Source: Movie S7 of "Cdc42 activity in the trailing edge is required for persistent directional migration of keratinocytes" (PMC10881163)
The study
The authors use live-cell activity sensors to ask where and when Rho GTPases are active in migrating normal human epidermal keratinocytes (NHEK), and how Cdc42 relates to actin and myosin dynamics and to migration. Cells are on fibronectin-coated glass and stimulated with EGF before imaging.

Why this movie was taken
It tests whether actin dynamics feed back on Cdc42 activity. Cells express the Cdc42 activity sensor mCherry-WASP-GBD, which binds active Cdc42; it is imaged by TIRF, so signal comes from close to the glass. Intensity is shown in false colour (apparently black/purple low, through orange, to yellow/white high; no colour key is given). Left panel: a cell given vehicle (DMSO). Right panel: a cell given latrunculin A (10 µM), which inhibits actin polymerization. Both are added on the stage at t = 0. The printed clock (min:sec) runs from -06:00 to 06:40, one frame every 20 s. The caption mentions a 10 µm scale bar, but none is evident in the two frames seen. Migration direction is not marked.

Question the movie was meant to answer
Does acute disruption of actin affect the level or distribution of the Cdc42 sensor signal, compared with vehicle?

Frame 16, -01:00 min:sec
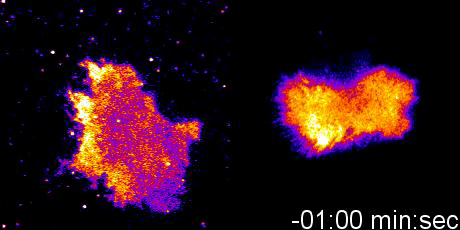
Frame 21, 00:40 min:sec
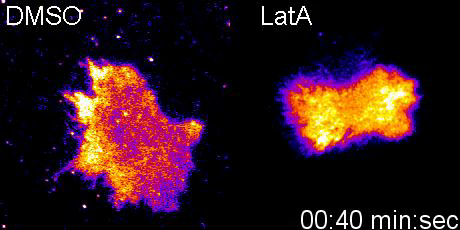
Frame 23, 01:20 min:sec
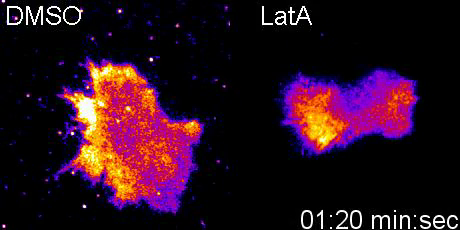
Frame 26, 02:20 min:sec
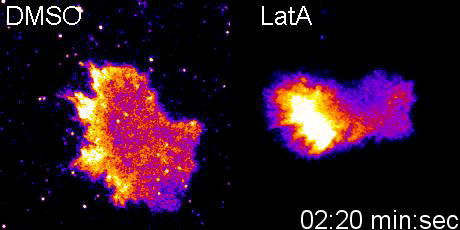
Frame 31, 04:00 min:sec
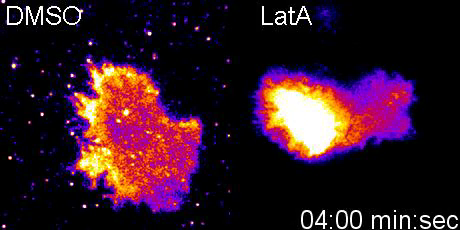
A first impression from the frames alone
Signal loss at the waist and narrower end comes before the gain at the rear and is not reversed. Seen: most of the cell dims by 01:00 to 01:20, while the surviving patch only starts to brighten at 01:40. The narrower end then stays weak to 06:40. Inference: because loss leads gain, the growing domain cannot have caused the initial loss by titrating sensor or GEF. Because it persists, a brief focus jump on addition cannot explain all of it. Actin may support Cdc42 activity at the former front and restrain it at the rear, or the front-end membrane may lift off the glass early. This suggests opposite actin feedback at the two ends of one cell.

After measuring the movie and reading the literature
Latrunculin: sensor dims cell-wide before rear brightens
In one skin cell given an actin-blocking drug, the Cdc42-sensor signal near the glass dropped almost everywhere about a minute later; the rear then brightened while the front stayed dim, but without a membrane or focus control this cannot be assigned to Cdc42 activity.

Three tests needed to speak about Cdc42 itself could not be run: a sensor/membrane ratio, a membrane-to-glass distance, and a second latrunculin cell. What follows describes near-glass sensor signal in 1 of 1 treated cell.

Seen. After latrunculin the signal does not simply move from front to back. At 40 s the narrow, former front end flashes by about a quarter. At 60 s almost the whole cell dims in one frame: 82 of 85 blocks fall by more than 10%, including 34 of 37 at the broad rear. From 100 s the rear brightens and spreads, while the narrow end falls until 120 s and then stays near half its pre-drug level. Blocks that end dim first fall at a median of 60 s; blocks that end bright first exceed baseline at 120 s. Eight panels without latrunculin show no comparable one-frame drop. The observation is confirmed.

The order does argue against the growing rear domain causing the initial loss by titration. The idea of opposite feedback at the two ends is weaker, since both ends dim first. Features outside the main cell outline also warn of an optical component: one stationary speck and a haze above the notch swell before addition, flash at 40 s and collapse with the cell, the speck tracking the narrow end at r = 0.90.

Optics alone seem insufficient. At matched speck brightness the narrow end is 120 before and 76 late, the broad end 148 and 229, and neither rescaling nor blur explains the drop. This control is one faint speck that fades late and still correlates with the narrow end afterwards, so it is suggestive only. Also against me: the loss is deepest at the waist and narrow end, as a front-specific effect would predict; the rear was already declining before the dip; and part of the rear gain is spreading into new pixels.

Untested: cause and mechanism. I favour a mechanical and optical change followed by rear growth (about 60%) over front-specific Cdc42 loss (about 18%).

The source paper's Fig. 2E shows this cell, and its kymograph contains the flash, dimming and dim front; the text discusses only the rear increase. Its average over more than 27 cells covers 0-13 um from the retracting edge and shows no early dip, so this cell's rear dip may not be general. Reporter redistribution after latrunculin is known in fission yeast, and actin restraint of Cdc42 in neutrophil-like cells. The cheap next step is to score the front half of the existing kymographs, then repeat with a membrane marker.

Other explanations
A. Genuine loss of active Cdc42 at the former front, with actin supporting it there (about 18%). For: larger loss at narrow end and waist (median dlog -0.51 and -0.59 against -0.30), continued fall to 120 s, persistence after speck matching. Against: 34 of 37 broad-end blocks fall too; no ratio; features outside the cell fall in the same frames. 1 cell.

B. Pure focus or illumination jump (about 12%). For: flash then fall, speck and haze co-vary with the cell. Against: linear rescaling of 40 s to 60 s leaves residuals of +19 (broad quarter) and -16, -6 (waist, narrow), R2 0.71; best blur-and-scale RMS is 23 against a late frame difference of 11.8; narrow end stays low at matched speck brightness. A tilt or uneven TIRF field would escape these tests.

C. Titration of sensor or GEF by the growing rear domain (about 5% for the initial loss; open for maintenance). Against: 519k and 127k lost with almost no gain in view. TIRF cannot see uptake off the glass, and saturation hides part of the gain.

D. Front retraction (under 5%). Against: edge at 412 px through 100 s.

E. Bleaching (under 2%). Against: cell mean rises 110 -> 150 before addition; the loss is abrupt.

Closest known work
Nearest: PMC10881163 (opened), the source. Same cell; reports the rear increase, displays the front loss without discussing it. Left as new: the timing order and the cell-wide dip, in 1 cell.

PMC5106388 (opened, passages): fission yeast, latrunculin A. A CRIB reporter of active Cdc42 leaves the growing tips and forms ectopic patches that move towards the cell centre, more slowly than actin loss; it needs the stress kinase Sty1. Same: reporter lost in one place, appearing in another. Differs: walled yeast, stress-kinase route.

PMC8595684 (opened, passages): optogenetically stimulated neutrophil-like cells; latrunculin raises the Cdc42 response amplitude and strengthens the negative response after stimulation. Same: actin restrains Cdc42. Differs: response to receptor input, no front/rear comparison.

PMC11378572 (opened, searched for latrunculin without a match; only the abstract opening read): mast-cell waves, delayed Arp2/3 recruitment antagonises FMNL1 and active Cdc42.

My title-and-abstract searches returned no paper on opposite front and rear Cdc42 responses to latrunculin in a keratinocyte.

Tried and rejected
- Simultaneous complementary front-to-rear transfer: rejected for the initial loss; about 12% of the loss does overlap the gain.
- Pure linear change or blur: poor fit.
- Front retraction: edge fixed through 100 s.
- Spontaneous fluctuation: largest one-step half-cell drop in eight panels without latrunculin is dlog 0.15.
- Dependence on the colour table: the cell-wide dip and the order survive on raw R+G+B.
- Far background: clipped to zero, uninformative.
- Several specks as focus reference: only one was usable.
- Could not run: sensor/membrane ratio, membrane-glass distance, other latrunculin cells. One last search was refused on quota.

